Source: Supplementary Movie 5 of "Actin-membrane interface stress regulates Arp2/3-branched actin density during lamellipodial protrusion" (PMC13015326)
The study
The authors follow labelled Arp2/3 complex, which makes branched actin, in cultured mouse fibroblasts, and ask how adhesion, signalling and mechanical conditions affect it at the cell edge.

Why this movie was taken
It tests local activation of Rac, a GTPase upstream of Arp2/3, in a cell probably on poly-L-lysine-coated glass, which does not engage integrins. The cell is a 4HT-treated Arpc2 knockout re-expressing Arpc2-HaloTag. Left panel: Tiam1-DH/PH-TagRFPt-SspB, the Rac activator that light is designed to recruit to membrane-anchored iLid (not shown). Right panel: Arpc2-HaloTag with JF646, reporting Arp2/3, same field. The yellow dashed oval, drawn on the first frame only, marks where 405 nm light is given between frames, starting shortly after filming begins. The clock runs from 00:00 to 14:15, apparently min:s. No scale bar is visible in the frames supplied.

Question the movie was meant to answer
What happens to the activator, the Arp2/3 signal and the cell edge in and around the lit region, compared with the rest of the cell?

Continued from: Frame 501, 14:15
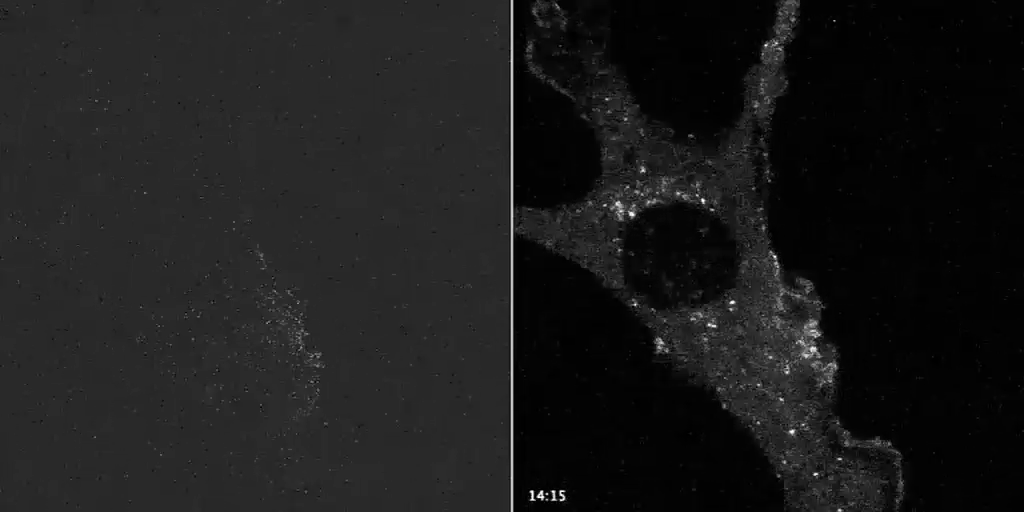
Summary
Tiam1-DH/PH loads Rac with GTP. Rac then activates WAVE, which turns on Arp2/3 to build branched actin that pushes the membrane. At 00:00 Arpc2 marks the fan and some process edges, while the target flank is quiet. Tiam1 rises on this flank from 00:20, Arpc2 by 00:23, and edge Arpc2 is near its plateau by about 00:40. Protrusion is slower: a small lobe is visible by about 01:40, and separate outgrowths join by 03:01.

From 03:55 the flank cycles. Lobes open, fold into Arpc2-rich clumps and reopen, with a dense band near 08:30–09:00, dispersal near 09:40, a new lobe at 10:01 and another at 13:54. Tiam1 stays enriched but varies: edge signal peaks before 03:00, then mostly runs at half to two thirds of that. Some collapses (05:07, 10:56–11:17) occur without a drop in it.

The flank keeps its gain, averaging about a quarter of a nuclear diameter by 05:00 and a third at the end, but never forms a stable, broad lamellipodium. The fan and lower process keep remodelling; the lower process advances broadly from 12:10 with no clear Tiam1 enrichment.

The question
The movie answers this partly. It is clear about the local sequence: Tiam1 accumulates at and somewhat beyond the lit edge, Arp2/3 follows within seconds, and net protrusion takes more than a minute. Later, Tiam1 and Arpc2 tend to rise and fall together along the flank, most clearly in its middle. Elsewhere, Tiam1 stays weak. The fan's Arpc2 rim weakens over the first few minutes and the slender process thins by a quarter before recovering, so mild competition is possible, but rimmed edges keep returning and severe depletion is unlikely.

Causation is less certain. This is one cell, its unlit edges also ruffle, and there is no inactive-Tiam1 or light-only control. Rac-GTP, actin and adhesions are unseen, and folded membrane can raise both signals. In the study's companion movie of the same design, Tiam1 is recruited just as quickly, but Arp2/3 in the target hardly changes at first, rises only slightly late, and the edge does not advance. The response is therefore not automatic. Which of the two cells is on poly-L-lysine is not certain: the onset of recruitment fits that label here, while the file number fits fibronectin. One cell of each cannot establish a substrate effect.

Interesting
1. The cell body shifts toward the light. The nucleus moves by 25–30% of its diameter, steadily from the first minutes, and the unlit concave edge behind it follows, mainly after about 09:00, while other concave edges stay nearly fixed, arguing against stage drift. In neutrophil-like cells, local Rac-driven protrusion activates Rho at the opposite side (PMC13279283); a similar link here is only a guess, since the nucleus starts moving before the flank advances. I am confident of the shift, but not of its cause. Test: illuminate the opposite flank, with inactive-Tiam1 controls, a Rho reporter and myosin or LINC-complex disruption.

2. The first lobe (02:30) forms near the upper end of the Tiam1 zone, just beyond the drawn target, not at its brightest part. Local tension, WAVE supply or adhesion may set where Rac succeeds. I am moderately sure of the position, but one lobe could be chance. Test: map first-lobe positions across cells with Rac and WAVE reporters and shifted targets.

3. Protrusions collapse and restart while Tiam1 remains recruited, suggesting an excitable or mechanically limited system. In other mammalian cells, Rac recruits Rho activators that couple protrusion to retraction (PMC10724141); poor anchorage or fluctuating recruitment could also contribute. I am confident of the cycling, but not of its mechanism. Test: image actin flow, Rac-GTP and Rho during constant recruitment, comparing adhesive substrates and myosin inhibition.

